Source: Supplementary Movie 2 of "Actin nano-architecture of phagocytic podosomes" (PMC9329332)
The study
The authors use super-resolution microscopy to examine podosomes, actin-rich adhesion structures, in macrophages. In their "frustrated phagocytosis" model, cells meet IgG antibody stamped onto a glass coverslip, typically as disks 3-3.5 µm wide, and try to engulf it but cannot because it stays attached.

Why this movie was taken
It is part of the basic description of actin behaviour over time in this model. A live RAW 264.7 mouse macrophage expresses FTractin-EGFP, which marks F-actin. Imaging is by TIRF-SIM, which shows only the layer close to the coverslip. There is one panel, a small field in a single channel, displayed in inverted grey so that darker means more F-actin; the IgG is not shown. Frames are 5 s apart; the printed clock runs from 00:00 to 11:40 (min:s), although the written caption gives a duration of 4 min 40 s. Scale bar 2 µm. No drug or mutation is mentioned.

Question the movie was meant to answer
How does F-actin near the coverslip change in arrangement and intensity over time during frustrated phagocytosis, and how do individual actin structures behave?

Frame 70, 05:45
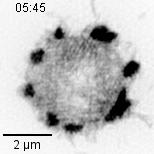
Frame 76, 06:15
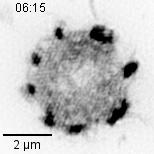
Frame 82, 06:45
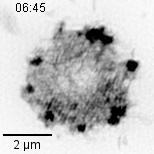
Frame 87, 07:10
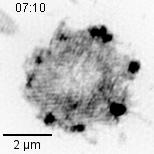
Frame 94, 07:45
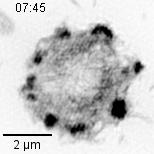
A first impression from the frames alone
New cores intercalate in the widest gaps, but only after the retracted margin has refilled. Seen: by eye the two gaps measure about 1.8-2.1 µm, wider than most others, and stay without a new core for minutes while their margins are concave. In the lower gap, mesh fills from about 08:00 and a core appears at 08:20. In the upper gap, the sheet returns at 08:30-09:05 and a core appears at about 09:40. Both persist to the end and give ten cores. Inference: spacing (lateral inhibition or actin competition) may set where a core can form, while membrane contact gates when it forms. One caution: after the left core disappears near 09:10, a gap of about 1.8 µm stays unfilled to the end, so width alone is not sufficient.

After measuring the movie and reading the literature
Two podosomes return in wide ring gaps
In one macrophage trying to swallow a glued-down disk, two actin dots appear in the widest gaps of the ring, near where earlier dots had stood, but only one of the two waits for the cell edge to spread out again first.

The tests this claim needs, many rings, a membrane marker and actin inhibition, cannot be run on these files. What can be measured is one ring in one cell with two events, and one of the two contradicts the proposed rule.

A macrophage that cannot swallow an IgG disk surrounds it with podosomes, seen here as dark actin cores. The first reader saw two cores join the ring in its widest gaps and proposed that each waited for the retracted cell edge to return.

The two cores are real. The lower persists from about 08:15-08:25, the upper from 09:35, both to the end. Their gaps were the second widest (1.94 µm) and the widest (about 2.2 µm), against a typical 1.2-1.4 µm.

Waiting holds for 1 of 2. In the upper gap the actin margin fell from 2.59 to 1.89 µm from the centre, recovered to about 2.36 µm by frames 106-110, and the core followed at frame 116. In the lower gap the margin was 2.09 µm when retracted and 2.07-2.12 µm around the birth, still concave; it reached 2.24 µm only 90-120 s after the core appeared. Inner mesh thickened at about the time of birth, so only a looser wording survives.

Width plus an extended edge is not sufficient. A bottom gap of mostly 1.6-1.96 µm under an extended margin stayed empty for over six minutes after losing its core.

The first reader missed that both sites had carried cores earlier. The later cores settled 0.13 and 0.23 µm from the earlier median positions. This fits ordinary turnover but does not prove memory: a random ring point comes within 0.25 µm of an early core 27% of the time; the old cores ended by merging or fading towards neighbours, about 0.5 µm from the later cores; and only 2 of 4 emptied sites refilled. Gap preference is not proved either: chance is about 5% before allowing for crowding. Old sites are also gap centres, so the ideas cannot be separated. The lower core may have come from a patch beside its neighbour.

The paper states that podosomes in this setting sometimes dissolve and reform in the same position, and shows it from this recording in Fig. 1g, marking another core; its last still includes both cores discussed here. A companion model gives constant spacing. None of three other movies offers a usable test.

Seen: two cores return in wide gaps, near earlier sites. Inferred: normal turnover under a preferred spacing. Untested: what causes position or timing, including gating by membrane contact.

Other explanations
1. Gap width (lateral inhibition) sets position: about 40% as a contributor; cause untested. For: 2 of 2 births in gap rank 2 then 1; a published model gives constant spacing. Against: chance 0.053 for randomly placed births, higher once crowding is counted (inference); bottom gap stayed empty; in Movie 1 only 6 of 13 insertions were in the two widest gaps.

2. Margin refilling gates timing (the first reader's idea): about 8%. For: 1 of 2 events; also a left core born near frame 90 under an extended margin (about 2.3-2.4 µm) while the slightly wider, retracted lower gap stayed empty. Against: 1 of 2 events, the lower core forming under a still-concave edge; bottom and left gaps had extended margins and no new core. Partly trivial: TIRF cannot show a core where no ventral actin is near the glass.

3. Fission or relocation from a neighbour: about 25% for the lower core. For: a patch beside the far-right core at (125-127, 69-74), frames 93-97, vanishes as a spot arises at (124, 80) in frame 98. Against: about 0.25 µm in one 5 s frame through flickering mesh; lineage unresolved. Less likely for the upper core, separate from the cluster tail.

4. SIM pattern, drift or saturation: under 5%. Stripes are present, but both spots persist over 25 frames while other cores stay put.

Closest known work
NEAREST: PMC9329332 (source; opened in part). Same: same cell; re-formation in place, and merging. Left over: gap ranking and the margin time courses, from two events.

PMC9560619 (opened in part): reaction-diffusion model of podosome rosettes. Same: constant inter-podosome distance; 8.1 ± 1.4 podosomes on 1.75 µm radius disks and 23.4 ± 2.4 on 5 µm disks, so ten cores here is within about 1.4 SD. Differs: no insertion into gaps in the passages read; the authors say the analysis addressed static structures.

PMC13142426 (preprint; keyword passages): phagocytic podosomes said to maintain membrane-target contact. Same: links cores and contact. Differs: cores supporting contact, not contact permitting cores.

PMC1779809 (opened by keyword only; no match). PMC10202956, PMC5062568 and PMC5765046 were not opened; their abstract openings concern coordinated oscillations, clusters and rosette fission and do not mention a margin rule.

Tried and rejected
- Contiguous-threshold margin broke at thin sheet; replaced by an outermost crossing tolerating short holes, at three thresholds. Even that dips at threshold 50 in frames 111-115 (1.87 µm, upper gap), from holes in the sheet.
- Automated tracks break and switch inside saturated clusters, so births were rechecked in unfiltered frames.
- Positional memory as a statistical claim: rejected (27-54% chance).
- Widest-gap preference as a statistical claim: not established with two events.
- Movie 1 as a test: gap sizes depend on detection threshold and no margin refills.
- Not possible with these files: membrane marker, IgG channel, more small-disk rings, Arp2/3 inhibition.

